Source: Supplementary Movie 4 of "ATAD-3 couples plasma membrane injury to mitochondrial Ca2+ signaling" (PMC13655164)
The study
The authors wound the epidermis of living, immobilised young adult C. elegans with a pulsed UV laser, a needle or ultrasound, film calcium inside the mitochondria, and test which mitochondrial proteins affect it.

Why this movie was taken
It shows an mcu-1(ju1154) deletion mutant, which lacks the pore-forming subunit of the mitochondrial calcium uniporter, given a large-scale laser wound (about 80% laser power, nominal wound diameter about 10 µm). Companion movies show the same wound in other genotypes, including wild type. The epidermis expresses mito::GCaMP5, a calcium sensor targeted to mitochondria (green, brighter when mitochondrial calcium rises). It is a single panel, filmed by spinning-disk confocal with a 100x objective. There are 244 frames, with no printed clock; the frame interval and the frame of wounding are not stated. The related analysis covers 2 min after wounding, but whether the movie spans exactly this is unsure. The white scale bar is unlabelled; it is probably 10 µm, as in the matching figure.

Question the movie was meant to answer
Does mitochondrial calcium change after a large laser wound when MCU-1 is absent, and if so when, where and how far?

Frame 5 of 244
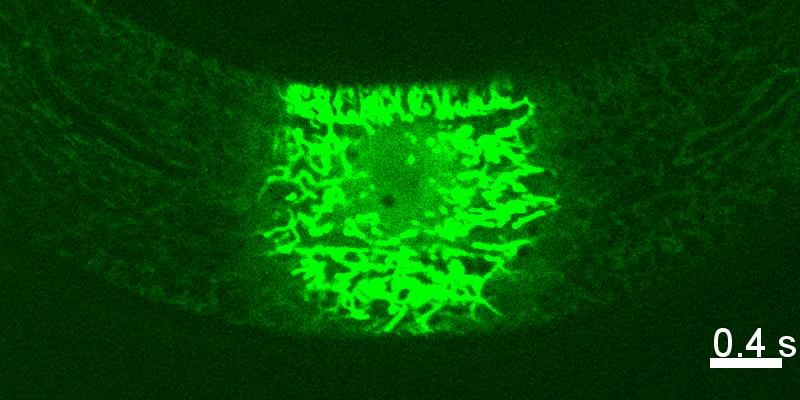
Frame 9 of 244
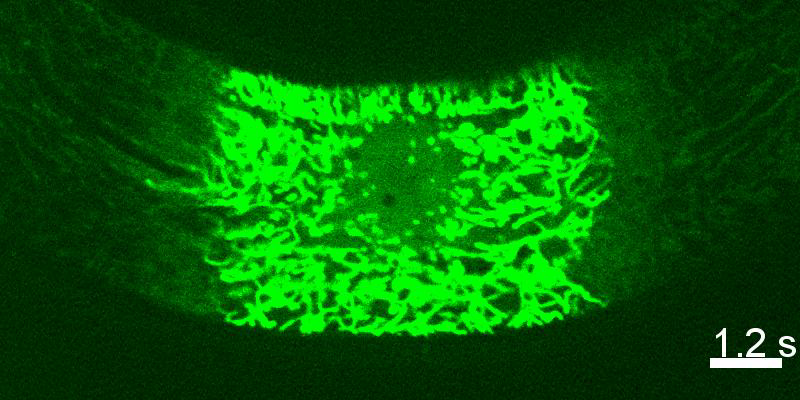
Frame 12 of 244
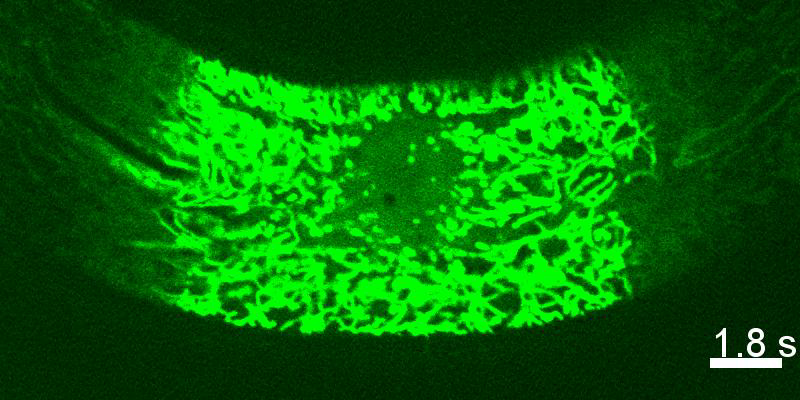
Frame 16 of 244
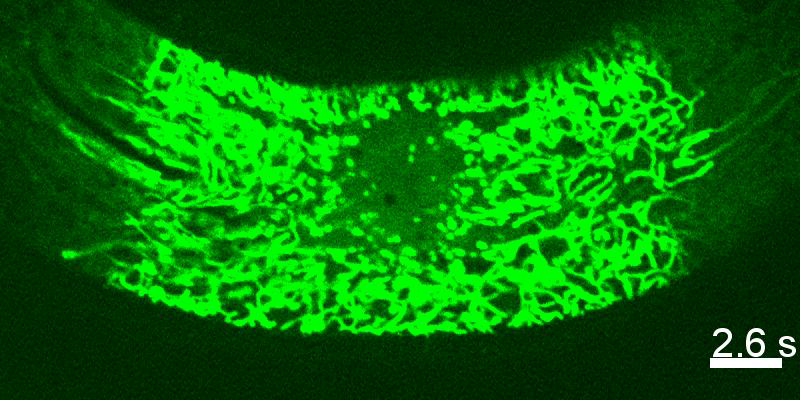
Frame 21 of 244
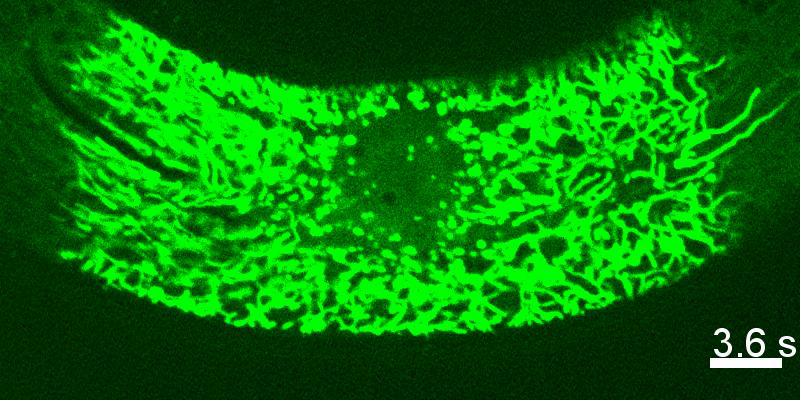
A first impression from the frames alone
Front distance squared grows linearly with time, with a spreading coefficient that looks too large for buffered calcium. Using extents in the notes (33, 52, 63, 74, 88, 104 µm at 0.4, 1.2, 1.8, 2.6, 3.6, 5.4 s; assumes a 10 µm bar), half-extent squared rises almost linearly at roughly 500 µm²/s and extrapolates to a starting radius of about 8-9 µm, near the size of the damaged core. That implies an apparent coefficient of order 100 µm²/s or more. Established: buffered cytosolic calcium usually diffuses several-fold slower. Inference: massive entry may saturate buffers, local store release may assist, or a faster messenger or bulk flow may carry the signal. A contour at the display threshold also moves faster than the underlying diffusion coefficient alone suggests.

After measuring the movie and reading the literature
Calcium front slows as diffusion from wound predicts
In one animal, the calcium signal after a large laser wound spread along the skin fast at first and then more slowly, as ordinary calcium diffusion from a strong source can do, and that animal is very probably wild type rather than the labelled mutant.

What could not be tested comes first. The cause of the spread needs itr-1 or gtl-2 loss, calcium-free medium and a cytosolic sensor, none of which these files offer. All kinetics below come from one animal, with one other for comparison.

A large laser wound opens the syncytial epidermis and mitochondria light up in two fronts along the body. The reader said distance squared grows linearly with time. Approximately, it does: this fits better than constant speed at 5 of 5 contours. At +80, r² = 103 + 529t within 0.8 µm, though a power law, t^0.44, is better, and the local slope is not constant. Speed falls from about 15 to 6 µm/s by 2-4 s, with no further slowing on the right, and the edge widens from 8 to 15 µm. A self-renewing wave would keep speed and width.

The claim that the coefficient is too large does not follow. The slope runs from 458 to 1018 µm²/s with the chosen contour. With a held source and a threshold of one thousandth, 529 µm²/s needs D of only about 24; with a threshold near half the source it would need 581. A saturable-buffer model with free calcium at 220 µm²/s reached 13, 24 and 47 µm at 0.2, 1 and 5 s, against 13, 26 and 52 measured. Only 4 of 32 parameter sets came that close, and none of 8 with clearance, so help from ITR-1 stores or GTL-2 entry, known in this tissue, stays open.

The genotype matters more. The paper reports no mcu-1 spread for about 30 s, and 7.26 µm/s in wild type. This file gives 7.0-7.5 µm/s in the paper's 1-4 s window, and its animal matches by eye the wild-type row of Supplementary Fig. 1c. The file labelled wild type behaves like mcu-1. The files appear swapped: an inference, unregistered but strong. The fast front should not be read as uptake without MCU-1.

In that other file a faint diffuse signal also spreads. A line fits its first 1.2-1.6 s better (5 of 5 thresholds); over 2.4-2.8 s on one side it slows and r² fits better (3 of 3), with slope 1019-1147 against 750-1010 here. It may report cytosolic calcium; that is untested.

The nearest analysis I opened is a square-root wound front in plants; the source paper gives a straight-line speed. What remains new is a time course in one worm with an ordinary sufficient explanation.

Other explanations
1. Buffered diffusion boosted by ER release (ITR-1) or GTL-2 entry, about 27%. For: a review reports that knockdown of either reduces wound calcium in this epidermis; the clearance models without a boost failed, 0 of 8. Against: no constant-speed stage in the main file. Not separable here.
2. Regenerative constant-speed wave as the main carrier, about 4%. For: MOESM5's first 1.2-1.6 s fits a line better, 5 of 5 thresholds. Against: its longer track slows from 18-20 to 10.5-12 µm/s; the main file slows and its edge widens.
3. Faster messenger or bulk flow, about 3%. For: nothing direct. Against: not needed for the speed. No flow measurement was made; by eye no tissue movement ran with the front.
4. Motion created by saturation or threshold, about 1%. Against: seen at all contours, including low ones. The coefficient, though, is contour-made.
Genotype rival, separate question: the file really is mcu-1, about 5%; see where_in_source_paper.

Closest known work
Nearest for the biology: PMC13655164 (opened): same wave, kymograph and linear speed; no diffusion law.
Nearest for the analysis: PMC9586480 (opened, passages): plant wound, r² proportional to t, exponent 0.494, D = 116 µm²/s for an extracellular glutamate front; other kingdom, messenger and compartment.
PMC7855202 (opened, passages): review of C. elegans wound calcium, GTL-2, ITR-1, MCU-1, and earlier tracing of epidermal calcium spread (Xu and Chisholm 2011, not opened, so a prior r² analysis there is not excluded).
PMC4335178 (opened, passages): free cytosolic calcium about 220 µm²/s; buffers slow it.
PMC3629559 (abstract only): fly epidermal wound flash through gap junctions; multicellular.
PMC7696937 (abstract only): mitochondrial calcium in mcu-1 worm pharynx; no wound.
Left as new: the square-root-like time course and its contour dependence in this epidermis, one animal.

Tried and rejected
Constant speed over the main run: worse than r² at 5 of 5 mean contours. Offset plus power law: helped at +40 (AIC -28.0 against -24.5), did not beat the r² law at +10 or +20, no gain at +80 or +110. Two-sided MOESM5 track: ended at 1.2-1.6 s and favoured a line 5 of 5; the one-sided track to 2.4-2.8 s favoured r² 3 of 3; both are reported. r² slope/4 as a diffusion coefficient: rejected because it depends on contour and source. The script in a check stopped on an index error after the main fits; the rest was redone in a check.

